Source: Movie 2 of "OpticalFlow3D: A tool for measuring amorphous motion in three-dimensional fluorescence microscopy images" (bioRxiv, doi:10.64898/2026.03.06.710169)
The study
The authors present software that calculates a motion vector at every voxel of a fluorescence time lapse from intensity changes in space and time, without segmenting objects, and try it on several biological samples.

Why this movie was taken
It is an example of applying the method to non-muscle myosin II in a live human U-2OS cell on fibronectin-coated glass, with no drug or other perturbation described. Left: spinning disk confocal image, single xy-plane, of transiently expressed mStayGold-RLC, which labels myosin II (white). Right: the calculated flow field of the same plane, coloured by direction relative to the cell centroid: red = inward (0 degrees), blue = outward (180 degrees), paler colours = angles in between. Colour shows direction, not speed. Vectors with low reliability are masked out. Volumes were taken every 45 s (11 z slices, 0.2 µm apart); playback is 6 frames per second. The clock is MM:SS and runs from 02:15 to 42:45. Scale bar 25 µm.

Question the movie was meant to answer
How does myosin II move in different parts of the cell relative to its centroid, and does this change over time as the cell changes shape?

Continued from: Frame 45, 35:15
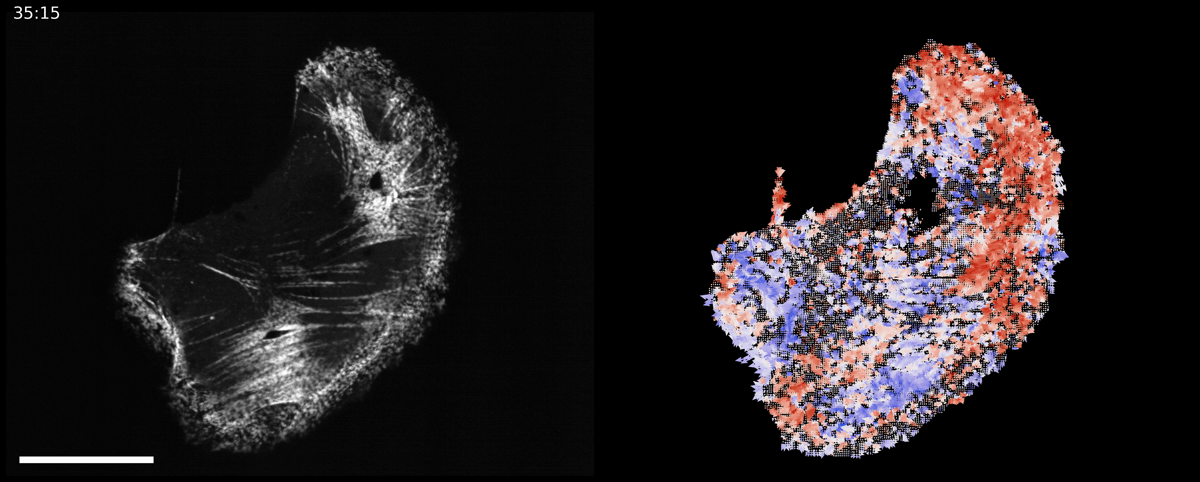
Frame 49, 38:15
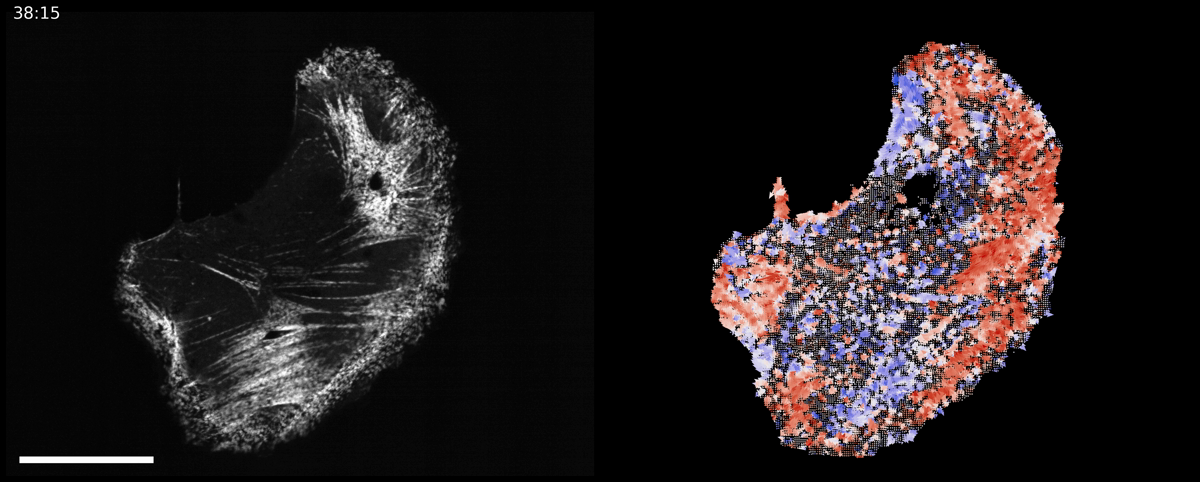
Myosin now flows inward from both ends of the cell. In the rear protrusion, the outward motion of the body gives way to an inward domain at 36:00 that covers most of the protrusion by 36:45 and holds to 38:15, joining the inward rim already present at the tip. The edge barely retracts and its lower flank stops advancing, so this is probably retrograde flow of the network behind an anchored edge, now reaching much deeper. RLC in the body thins as this happens, leaving myosin mostly in the bundle along the lower flank.

The lower convex lamella regains its inward band from 36:45, so the loss I reported at 35:15 was temporary. Uniform cell or stage drift could not move opposite sides inward together. The outward patch in the lower lobe shrinks but persists against this band, suggesting myosin converges there. Between the nodes, sideways fibre motion breaks into incoherent patches, perhaps because pulls from both sides nearly balance.

Along the concave side of the upper arm, an outward strip lengthens from 37:30, creeping toward the arm's tip, while the bundles beside it and the convex rim move toward the node. The arm's network is probably being pulled two ways along its length. The thin process keeps shortening with wholly inward flow.

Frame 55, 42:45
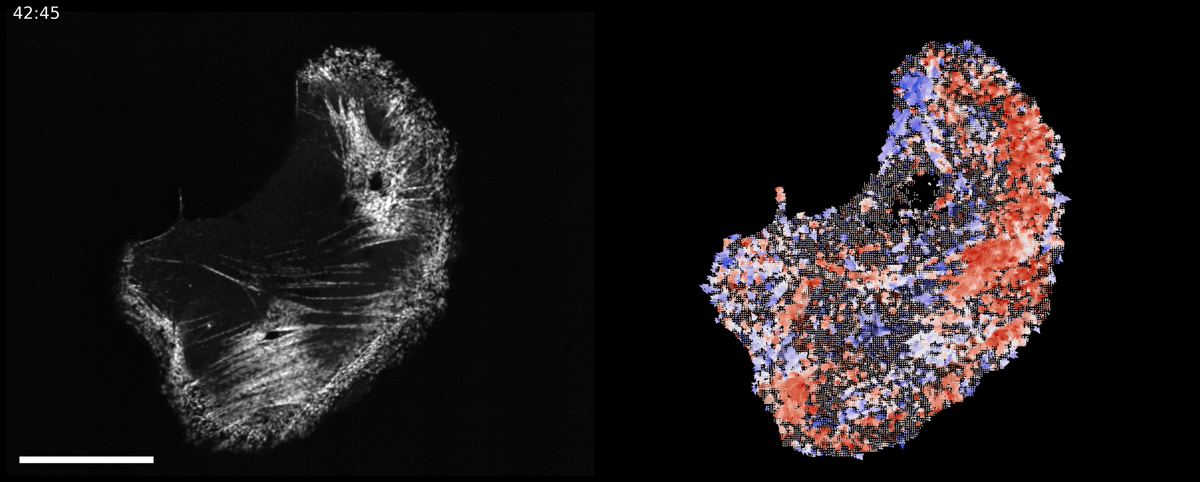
The inward flow at the rear protrusion proves to be an episode, while the mid-convex lamella and lower rear lobe remain steady sources of retrograde flow. Myosin across the protrusion keeps moving inward until about 41:15, then its motion fragments and by 42:45 is mixed, with outward vectors near the tip. The tip barely moves, so coupling between its network and adhesions, or its actin assembly, probably fluctuates rather than the edge retracting.

The lower lobe's outward patch shifts toward the lower node by 39:45 and then breaks up, while inward motion widens through the lower rear lobe. The convergence I inferred there at 38:15 was therefore brief. Along the lower convex lamella, inward flow becomes patchy and a sideways-moving area develops behind it from 41:15, perhaps as fibres pull laterally.

The outward strip on the arm's concave side persists, but inward flow at the arm's tip breaks up. The concave edge's inward margin fades by 42:45, so any slow retraction has probably paused. The thin process has been reeled in to a short stub. Over the movie the convex edge hardly changes, whereas the rear is remodelled: a protrusion grows, the edge below it first withdraws and then fills in, and a myosin bundle comes to line it.

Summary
Non-muscle myosin II filaments pull on actin, and adhesions to fibronectin carry that tension to the glass. In this crescent-shaped cell, myosin flows inward through the convex lamella throughout, at roughly 0.05-0.1 µm per minute, while its edge barely moves, as expected if actin assembly offsets retrograde flow. The lower part joins only from about 06:00. The interior is changeable: a broad outward zone at 02:15 breaks up by 06:45, and myosin later converges intermittently on two dense nodes, notably at 22:30.

The rear starts a protrusion by 08:15-09:00. Its tip advances roughly 8 µm by 22:30, fills with myosin and stalls. From about 15 minutes its body moves outward against an inward-moving rim; inward flow takes over the body only at 36:00-41:15. The edge below first withdraws nearly 5 µm, then from about 25 minutes spreads back and fills the notch by the end, lined by a myosin bundle. A thin process is reeled in by about 12 µm. Meanwhile the lower lobe's punctate myosin gives way to aligned fibres. Adhesions and actin are unlabelled, so their roles remain inferred.

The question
The movie answers this partly. Regional differences are clear: the upper and middle convex lamella and the lower rear lobe stay mostly inward, whereas the interior and rear margin change direction. The link to shape is clearest at the protrusion: outward motion accompanies advance at 09:00, an inward rim appears as the tip slows, and the body is mixed by 42:45. The link is not simple, because the body still moves outward after the tip stalls, and the lower lobe's rear margin and the convex lamella flow inward with little edge movement. Neighbouring outward regions can also move in different directions, as at 25:30. One cell cannot establish cause, direction labels flip across the centroid, brightness changes can mimic movement, and colour gives no speed.

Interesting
1. The lower lobe replaces many myosin puncta with parallel fibres, gradually between 09:00 and 42:45. In other U2OS cells, thin actomyosin arcs fuse during inward flow into thick contractile bundles (PMC4714978); filaments may align here under rear-anchored tension. The change is clear, the cause uncertain, and a focus shift could contribute. Imaging actin and paxillin through the full volume, then cutting fibres by laser, would test this.

2. The protrusion first advances with little myosin, then fills with a meshwork that is squeezed between an inward rim and an outward-moving body into a band along the edge. Compression of filaments from both sides may build this bundle, and the bundle may limit further growth. The order is fairly secure, the function speculative, because the flank keeps spreading with the band in place. Local optogenetic control of RhoA, with actin and adhesion markers, could separate these roles.

3. The lower vacuole-like hole narrows by 09:00, as RLC condenses around it, and lengthens along neighbouring fibres by about 31:30, while the upper stays rounder. Anisotropic tension may squeeze it, but focal drift or a changing organelle is possible. I am moderately sure of the shape change. Membrane labelling in 3D, plus acute myosin inhibition or fibre ablation, would show whether it rounds up again.

